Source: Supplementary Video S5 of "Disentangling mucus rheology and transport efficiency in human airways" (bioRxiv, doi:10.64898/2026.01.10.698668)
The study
The authors grow human bronchial epithelium from healthy donors' primary cells at an air-liquid interface, where beating cilia move the surface mucus in rotating vortices. They measure mucus transport, mucus mechanics and ciliary beating, and ask how these relate.

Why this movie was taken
To record mucus and the underlying cilia at three times in a culture with a mucus vortex. Unlabelled light microscopy, no fluorescent marker. Rows: t0, t0 + 3 h, t0 + 6 h. Left column: mucus vortex, scale bar 20 µm, clock 0 to 29 s over the 30 frames. Three right columns: close-ups of cilia, with a separate clock of 0.00 to 0.17 s, so they play far slower than the left column; cilia were recorded at 148 fps. Clocks are printed only in the top row and presumably apply to all rows. Orange outlines are hand-drawn regions about the size of one ciliated cell, holding several ciliary bundles; red arrows are computed optical flow vectors (direction and magnitude of local motion). The close-ups have no scale bar. Whether the same cells are shown in different rows is not stated.

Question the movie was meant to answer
How do mucus movement and ciliary beating compare across the three time points?

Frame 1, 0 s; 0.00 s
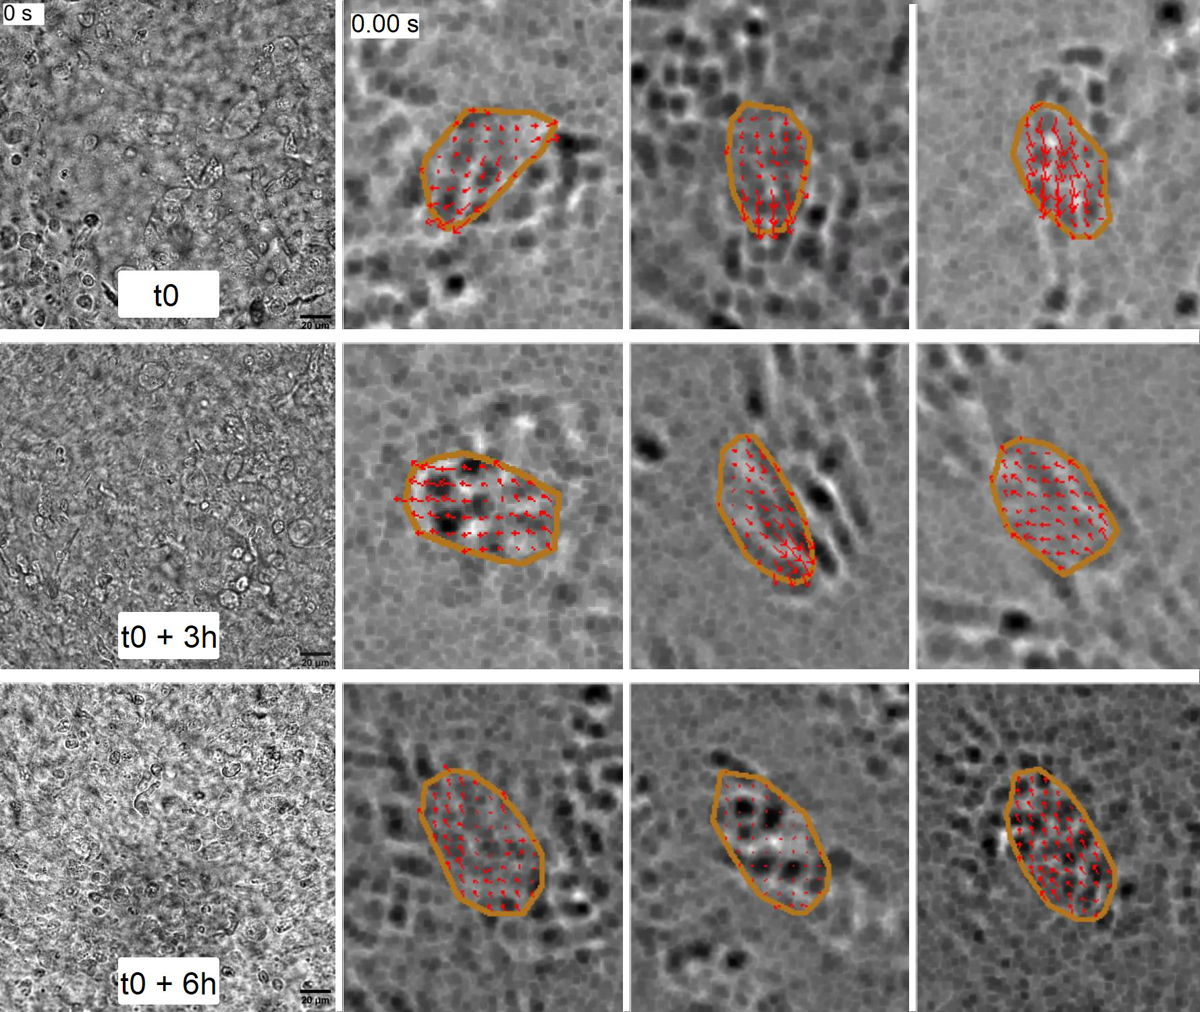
This is a human bronchial epithelium at an air-liquid interface. Its multiciliated cells each carry many motile cilia, and its secretory cells release the mucins that form the gel above. Dynein motors bend each cilium through a fast forward stroke and a slower recovery stroke. In airway epithelia generally, the cilia beat in a thin periciliary liquid and their tips push the gel. When neighbouring cells align their strokes, mucus is carried over long distances, and in a closed culture well this flow curls into a vortex. Transport therefore depends on beat frequency, amplitude, and direction, and on how the mucus resists or transmits the push. The experiment asks whether ciliary beating and mucus movement change together over 6 h.

At this instant, the mucus at all three times holds rounded bodies and threads, probably shed cells and debris, which can serve as tracers of the flow; a single frame cannot show their speed. Ciliary bundles appear as dark spots, and the flow vectors show that they are moving in every row. Motion is strongest in the third t0 cell and weakest in the middle cell at 6 h. Within most cells the vectors largely agree, so neighbouring bundles move together. These differences may only reflect beat phase, since cilia slow and reverse within each cycle.

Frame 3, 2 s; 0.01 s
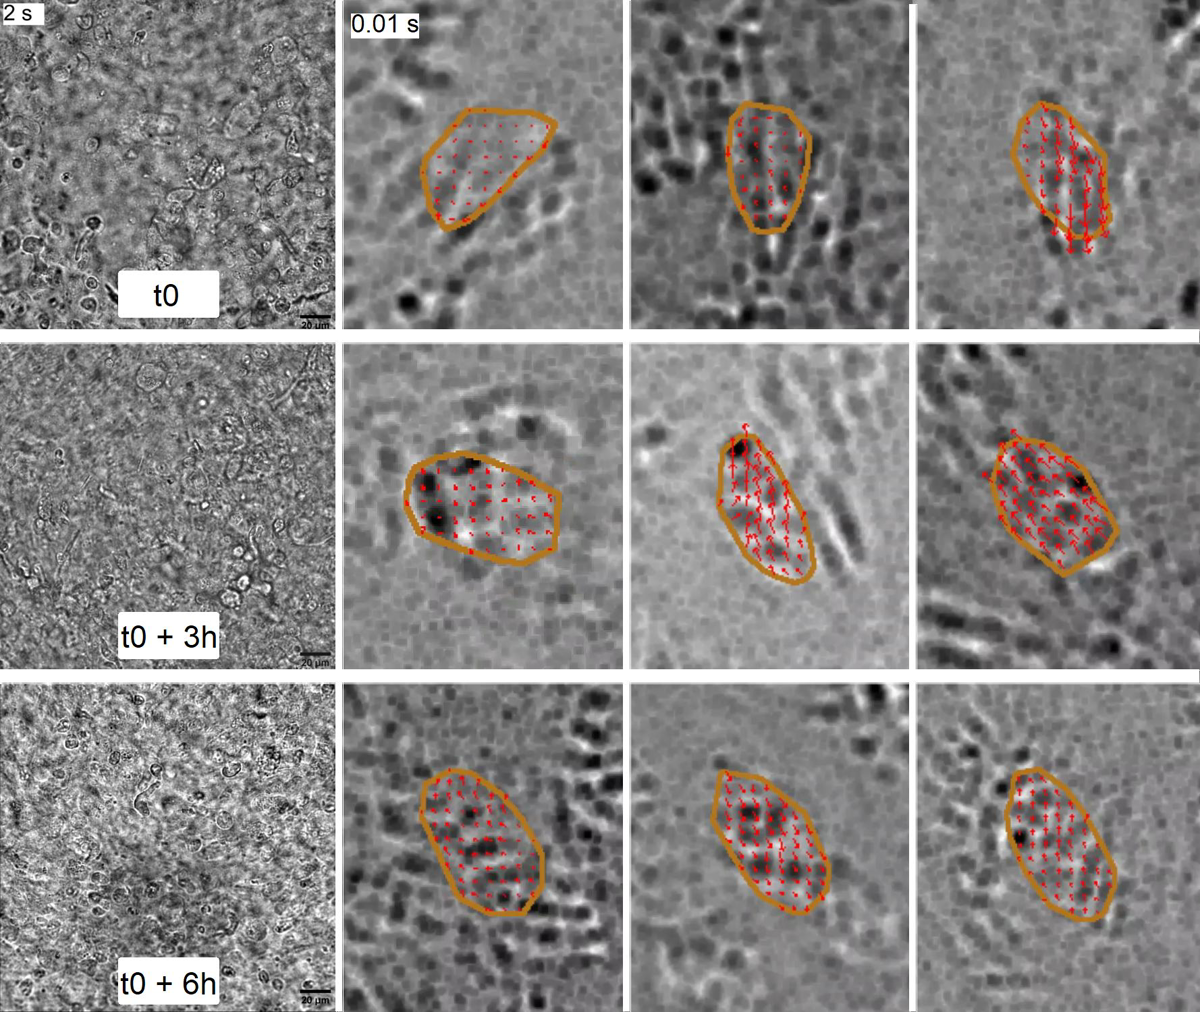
The cilia are passing through different parts of their beat, and some reverse stroke within about 14 ms. In the middle 3 h cell, motion toward one end of the cell first weakens, then returns strongly the opposite way. Halfway through, one end has already reversed while the other still follows the old direction, so its bundles are slightly out of phase, perhaps from a metachronal wave. Such a turn probably reflects dynein activity switching from one side of the axoneme to the other.

The first t0 and first 3 h cells slow sharply, probably near a turning point, while the third t0 cell keeps sweeping in the same direction. The middle 6 h cell, nearly still before, now moves coherently, supporting beat phase rather than ciliary failure as the reason for its earlier stillness.

Over its own 2 s, the mucus at t0 and 3 h turns as one sheet by about 1°: bodies 100 µm from the centre of rotation move nearly 2 µm, those close to it hardly at all. The 6 h bodies stay in place. Vigorous beating therefore drives a slow vortex at t0 and 3 h, and almost no transport at 6 h.

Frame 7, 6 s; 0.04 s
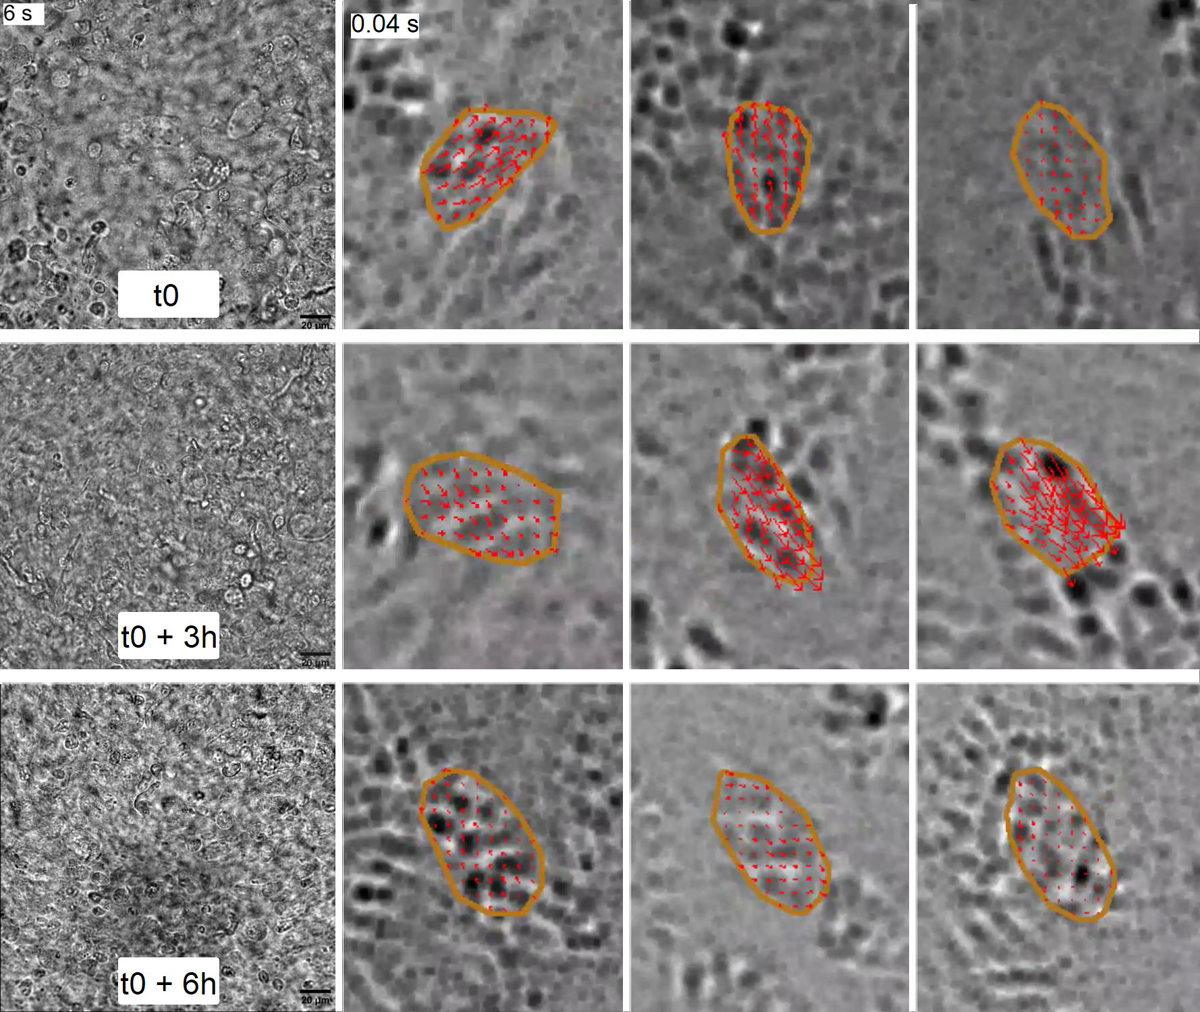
The cilia continue through their beat cycles, and the two 3 h cells show how fast a stroke can turn. In the middle 3 h cell, the stroke fades, reverses and then accelerates over about 20 ms. The third 3 h cell is still speeding up one way when it flips within roughly one to two camera intervals, then sweeps back with the strongest motion now on view. Unequal speeds are expected from the power and recovery strokes, but flow direction alone cannot say which is which.

At t0, the first two cells leave their slow phase for coherent sweeps, while the third decelerates and begins to turn weakly. All three 6 h cells now move little. The middle one swept coherently near 0.02 s and has since faded, so its quiet is a slow phase; the other two may also be in one, or may sweep less far.

The t0 and 3 h mucus keeps turning like a solid disc, by about 2° in 4 s, so bodies 100 µm from the centre travel 3-4 µm while 6 h bodies stay put. Rigid rotation at constant angular velocity is also known from other bronchial cultures (PMC5799192). Dozens of strokes thus yield only a few micrometres of transport.

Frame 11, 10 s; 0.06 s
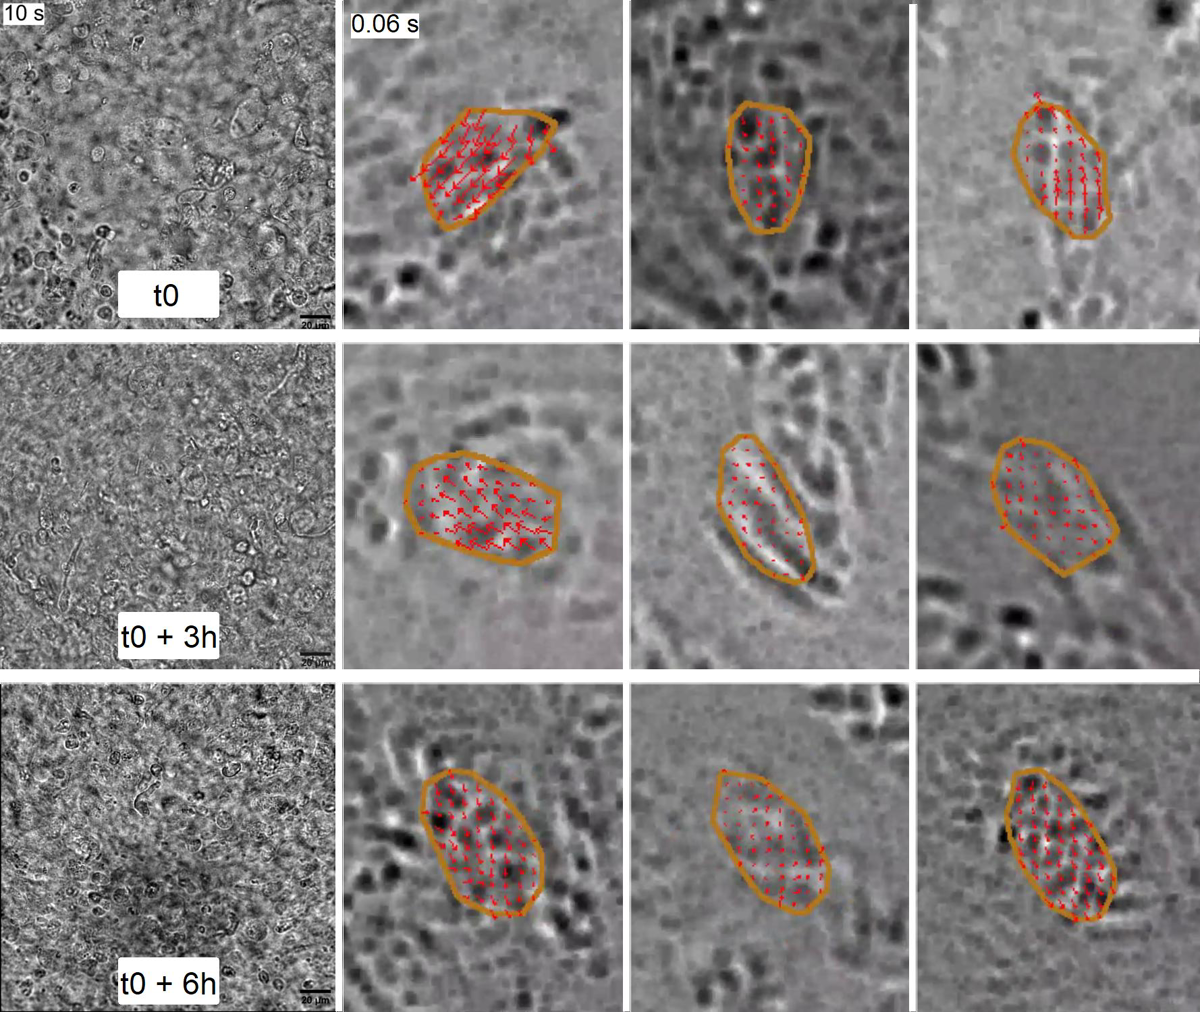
The cilia are finishing strokes and starting new ones, and the 3 h cells show how a stroke ends. In the third 3 h cell, the fast sweep peaks, fades and nearly stops within about 20 ms. The middle 3 h cell stops unevenly: bundles at the end where the stroke began slow first, while those at the far end are still sweeping. This repeats the phase lag seen at its earlier turn, as a metachronal wave would predict. The first t0 and first 3 h cells pause, then reverse strongly, while the third t0 cell gathers speed after its turn.

At 6 h, the first and third cells resume coherent sweeps, so their shared quiet was at least partly a slow phase. Their motion remains modest and the middle cell's weak, leaving a weaker stroke possible.

The t0 and 3 h mucus turns by about another 2° in the same sense, a steady rotation like that of a gel carried as one piece, while recognizable 6 h bodies hardly move. Coherent beating at 6 h therefore produces almost no visible transport, perhaps because the gel resists or cilia engage it poorly.

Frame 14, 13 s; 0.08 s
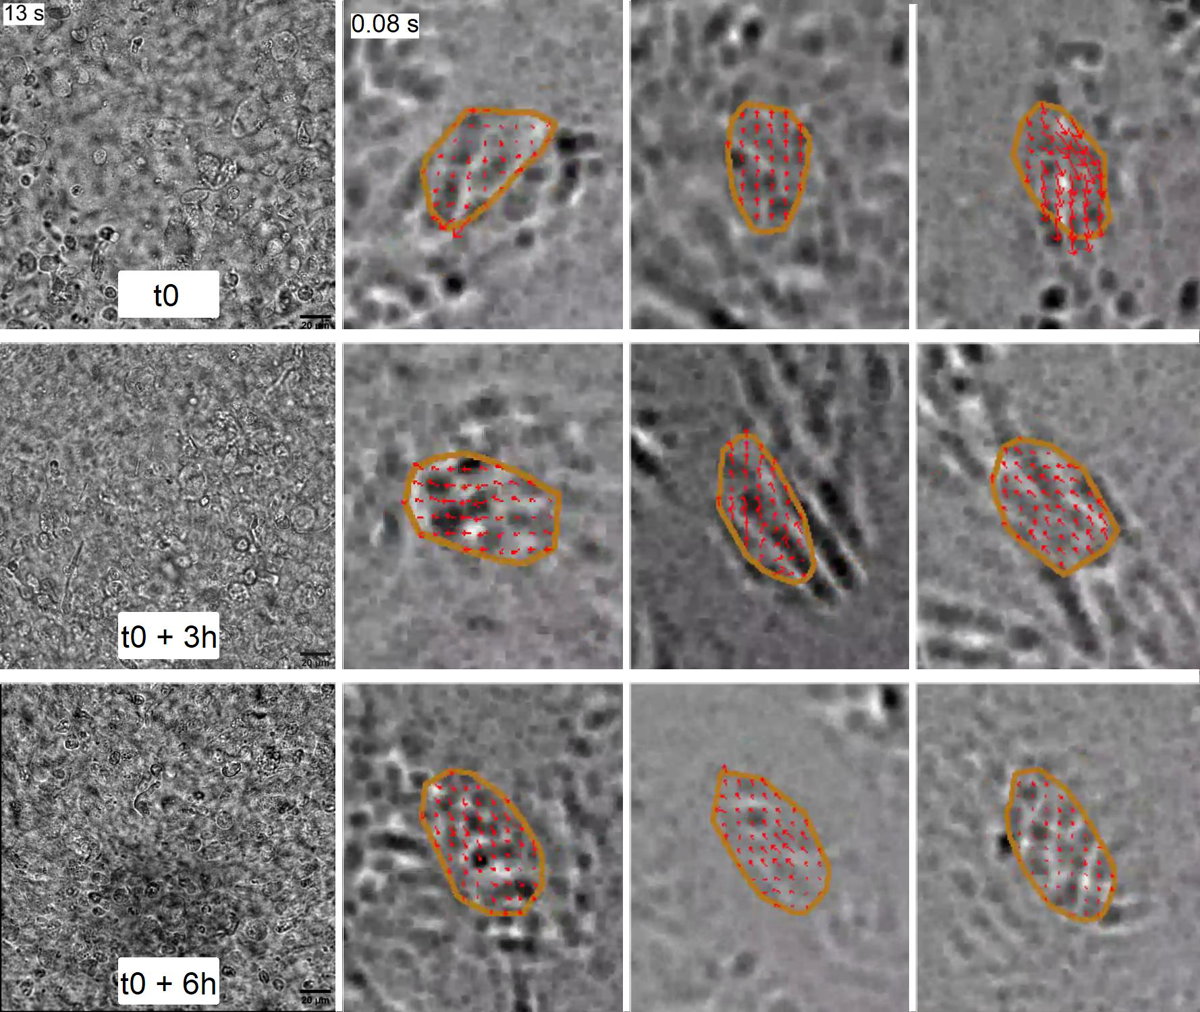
The cilia continue alternating strokes, and several cells are slowing or turning. The third t0 cell flips from a weakening sweep to its strongest reverse motion within about 14 ms, while the first t0 cell ends a strong sweep and nearly stops. In the first 3 h cell, motion fades at the trailing end while the leading end is still sweeping fast; the middle 3 h cell restarts at one end before the rest joins. Neighbouring bundles are therefore staggered in time, consistent with metachronal coordination. Near the 3 h cells, some bundles now look like long rods rather than round spots, probably because the cilia are leaning and seen lengthwise.

At 6 h, the first cell's sweep peaks and begins to ease, the third slows without turning, and the middle cell builds a modest coherent sweep opposite to its first one. These cells are not stalled, but their motion remains smaller than the strongest sweeps at t0 and 3 h, and their strokes last longer.

The mucus turns by about 1.5° in 3 s at t0 and 3 h, and almost not at all at 6 h, so the 6 h cilia keep beating without carrying the gel.

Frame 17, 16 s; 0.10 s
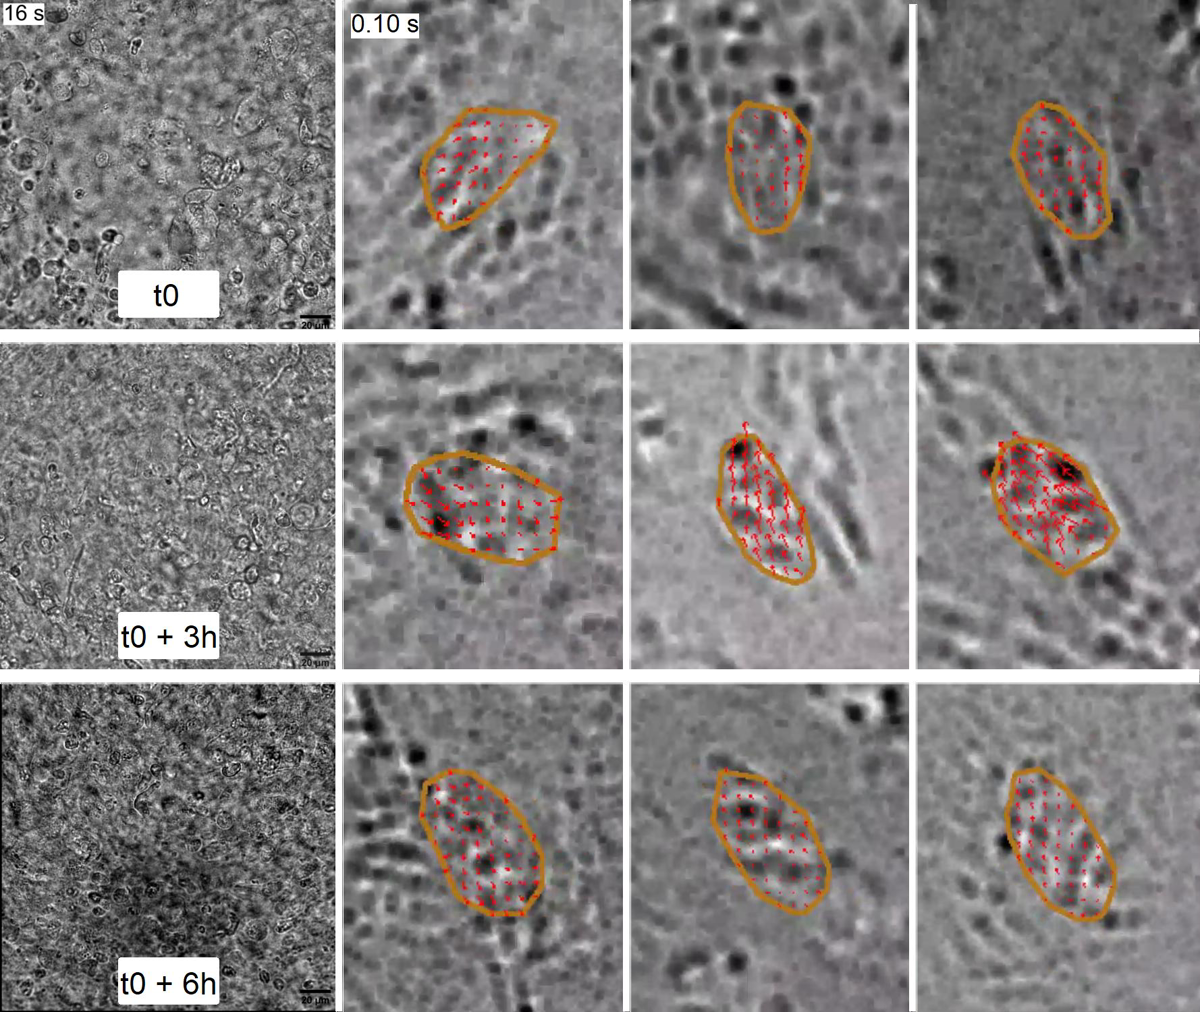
The cilia keep alternating strokes, and the third t0 cell shows one fast stroke from peak to end. Its strong sweep dies first at the trailing end, persists among bundles at the leading end, then nearly stops; within about 20 ms part of the cell begins a weaker return. A brief, fast stroke followed by a slower one fits a power and recovery pair, though which is which remains a guess.

At 3 h, the middle cell's sweep, which began at one end, now involves the whole cell, as staggered bundle activation would predict. The third cell accelerates from a weak start to the strongest motion now in view, while the first pauses and turns back. The first t0 cell restarts after its pause.

At 6 h, the middle cell's sweep fades, the first continues its old sweep more weakly, and the third almost stops and then gently reverses. These cells still cycle, but their strokes are weaker and more drawn out. The mucus turns by about 1.5° at t0 and 3 h, carrying bodies 100 µm from the centre 2-3 µm, with almost no displacement at 6 h.

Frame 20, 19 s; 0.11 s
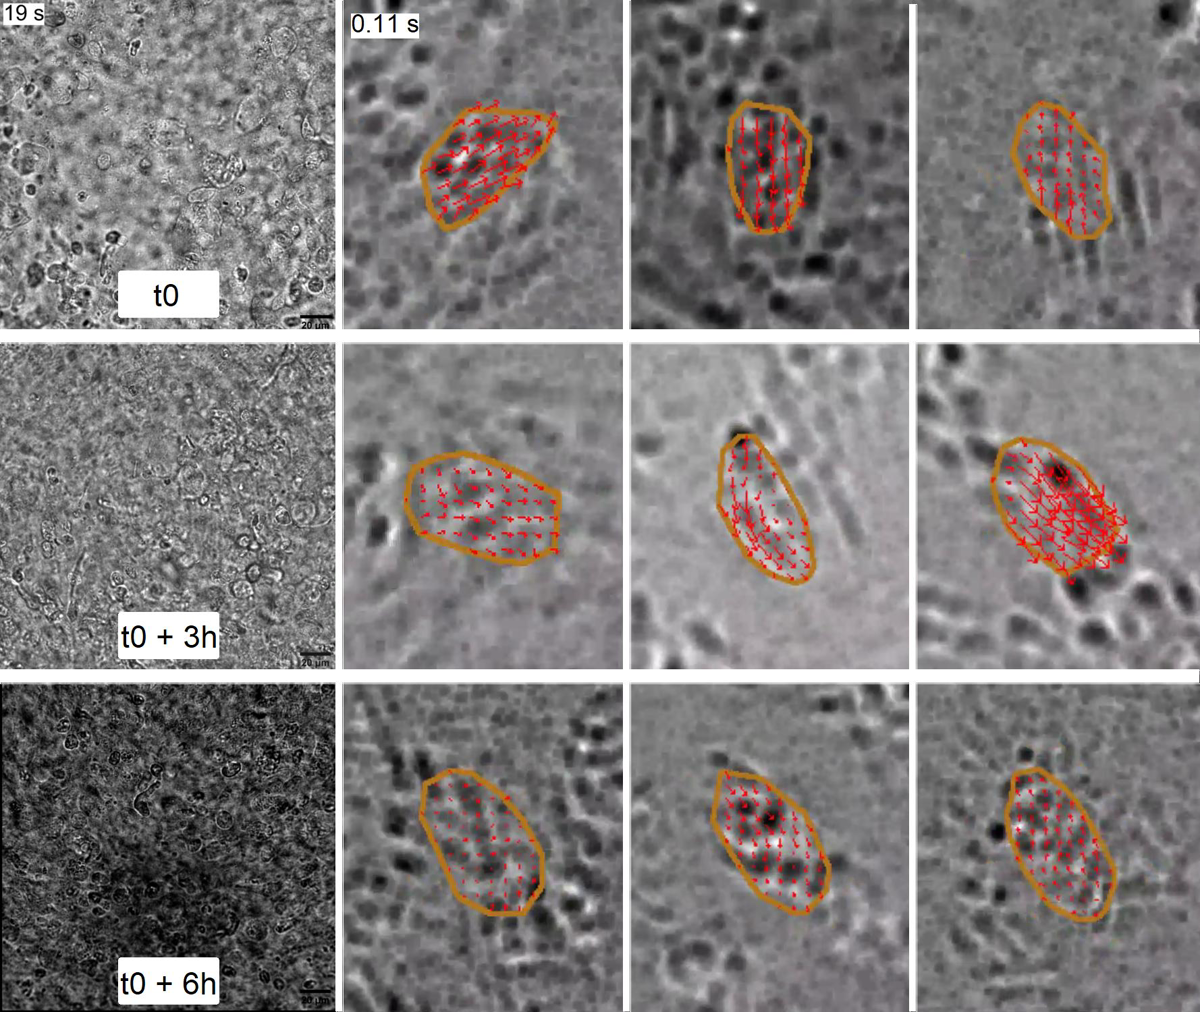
The cilia keep reversing stroke, and recruitment is again staggered within cells. In the first 3 h cell, motion starts at one end and spreads across the cell within about 20 ms. The third t0 cell likewise restarts at one end before most of it follows, and the middle 3 h cell turns first at one end. Bundles therefore activate in sequence, as metachronal coordination through hydrodynamic coupling would predict.

The third 3 h cell's sweep weakens, then flips into the strongest motion now in view. If this is the same stroke as its fast sweep near 0.04 s, its cycle lasts roughly 70-80 ms, a plausible 12-14 Hz. The middle t0 cell also flips into a strong sweep, while the first t0 cell accelerates without turning.

At 6 h, the middle cell turns and begins a modest coherent sweep, the third strengthens its gentle return and the first almost stops. They still cycle, but with less motion than t0 or 3 h peaks. Over 3 s, the t0 and 3 h mucus turns by about 1.5° while 6 h bodies hardly move.

